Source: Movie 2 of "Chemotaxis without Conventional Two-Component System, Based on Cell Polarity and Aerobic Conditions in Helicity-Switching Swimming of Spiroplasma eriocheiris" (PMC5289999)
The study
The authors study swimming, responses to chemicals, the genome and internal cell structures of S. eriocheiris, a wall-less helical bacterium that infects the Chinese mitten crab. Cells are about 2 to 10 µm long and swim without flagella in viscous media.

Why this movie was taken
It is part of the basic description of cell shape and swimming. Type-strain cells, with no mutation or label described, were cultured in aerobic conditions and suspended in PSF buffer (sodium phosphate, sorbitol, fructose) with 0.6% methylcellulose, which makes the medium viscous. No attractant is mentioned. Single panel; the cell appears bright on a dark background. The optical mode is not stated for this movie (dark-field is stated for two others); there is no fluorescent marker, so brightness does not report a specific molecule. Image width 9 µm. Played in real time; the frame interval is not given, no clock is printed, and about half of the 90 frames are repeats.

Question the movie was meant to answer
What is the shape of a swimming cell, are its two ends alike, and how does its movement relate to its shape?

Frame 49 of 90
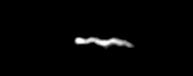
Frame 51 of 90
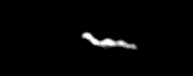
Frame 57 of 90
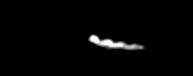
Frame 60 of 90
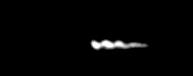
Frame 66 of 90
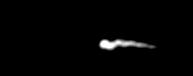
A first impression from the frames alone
A body crest stays parked over the faint strand while the cell threads past, as if the strand were a foothold. Seen: from frame 51 to 64 the crest nearest the knob stays within roughly 0.1 µm of the strand's position along the path, and the next crest ahead also keeps its place. Meanwhile both ends advance by about 0.7-0.85 µm. The crests drift slightly rearward near frame 60 and return by 62-63. A faint shadow under this crest in frames 57-63 may be the strand. The notes put the low slip down to the methylcellulose network and did not compare crest positions with the strand. Inference: the helix may hook over or push on the obstacle and thread past it with almost no slip. Slip is clear again by frame 66, once this crest has merged into the knob. The return of the crests would suit an elastic anchor. Chance alignment, or waves sampled too sparsely, could look the same.

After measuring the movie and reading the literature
Parked wave crests do not need a foothold
The bumps of this corkscrew-shaped swimming bacterium do stay almost still while the cell slides forward past a faint strand, but similar short pauses were measured about as often away from any visible fixed object as near one, so the strand need not be a foothold.

What cannot be settled comes first: focal planes are unknown, the strand is hidden under the cell during the bout, and there is one passage by one cell.

A corkscrew that grips its medium keeps its coils still in space while its body slides through. The first reader saw this beside a faint strand and asked whether the strand was a foothold.

The sight is real. In frames 51-64, about 0.43 s, the crest nearest the knob goes from 107.8 to 107.3 px and the pattern shifts 0.03 µm in sum, while both ends advance about 0.67 µm. The strand is fixed to within about 1 px. Parking is not perfect: the crest lags the strand by 0.14 µm at frame 60, and direct matching of frames 51 and 64 is weak (r = 0.35).

The decisive test is whether parking needs a nearby object. In Video1 and Video4, waves or bends were parked, with every excursion at most 0.1 µm, in 20 of 91 moving windows of 0.2 s. More than 0.5 µm from static objects it was 4 of 19; nearer, 16 of 72. These are about equal. Drift added to the data was recovered, and 31 of the 91 windows slipped by more than 0.25 µm, so the tracker can see slip. At this resolution bends are tracked with crests, and invisible fibres cannot be ruled out.

In the movie itself, six-frame windows are parked in 1 of 2 before the strand and 3 of 6 beside it. When the strand is seen beside the body in frames 42-46, it sits near mid-pitch, not at a crest. A crest falls within 0.1 µm of any point about a third of the time. The crests' return at frames 60-64 goes with forward motion of both ends, so it needs no anchor.

Several measurements go the other way. The longest parked runs in this movie all overlap strand proximity. The pre-strand count is zero for half of the window offsets, and no ten-frame greedy window is parked anywhere (0 of 7). Video3, which I first used as a control, has all its parked windows within 0.24 µm of a dark static patch, so I drop it as evidence against a foothold.

I conclude that short low-slip threading occurs without a visible foothold. That methylcellulose provides the grip is inferred; the nearest paper opened describes such polymers improving spirochete swimming and defines no-slip swimming. The source paper uses this movie for polarity in Fig 4A; no crest or strand analysis was found in the passages and Figs 3 and 4 examined. A real foothold stays possible at about 15%, chiefly as something that prolongs the bout.

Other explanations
(a) Strand as a foothold or elastic anchor: about 15%. For: about 0.4 s of parking beside it, drift and return, longest runs near it. Against: no excess near objects (4 of 19 far, 16 of 72 near); crest phase at the strand differs between fr 42-46 and 51-58; over the return both ends also advance. A small effect of one object cannot be excluded. (b) Aliasing at 30 frames/s: about 7%. Parking by aliasing needs about 19 µm/s; published helix movement is 8.8 ± 2.8 µm/s, near half a pitch per frame, so fast steps may be misread but 13 parked frames are unlikely. (c) Tracker or saturation artefact: about 3%. Same method shows rearward slip at fr 8-10, 49-51, 76-79 and recovers injected drift.

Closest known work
Nearest: PMC7225975 (opened), spirochete review: no-slip swimming is (v/f)/p = 1, the ratio rises with viscosity, and gel-like polymers such as methylcellulose form a quasi-rigid network that improves swimming. Same kind of effect; differs in being flagellar and averaged. PMC9710875 (opened): S. eriocheiris in 0.5% methylcellulose, helix movement 8.8 ± 2.8 µm/s; same species, no slip-versus-obstacle test in the passages read. PMC6244147 (opened): spiroplasma speed fluctuates strongly in time; no crest tracking seen in the passages read. PMC8432965 (opened): kink-driven screw model; nothing on strands in the passages read. PMC13310574 (opened): no relevant passage. PMC7099143 (kink translation in Spiroplasma) was not available, so a report there cannot be excluded. Left as new: only short lab-frame crest parking seen directly in this species.

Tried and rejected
My first version used Video3 as an object-free control; a distance check showed every parked window there lies within 0.24 µm of a dark static patch (probably a background-subtraction mark), and the counts fall with a looser match limit (five-frame windows: 5 of 11 at r>0.7, 4 of 19 at r>0.6), so it was withdrawn. Frames 27-38 as a clean pre-strand control was also withdrawn: the tip reaches the strand at about fr 33 and the non-overlapping windows there miss the 0.1 µm limit (+0.10 at fr 27-33 after rounding, +0.14 at 27-37). A check judged parking by net shift only; a check replaced it with a limit on every excursion. In Video1/4 the tracked features include large bends as well as crests (a check pictures), and tracks may split one cell. Step correlation fails at fr 22-27 and 48. A check crashed.

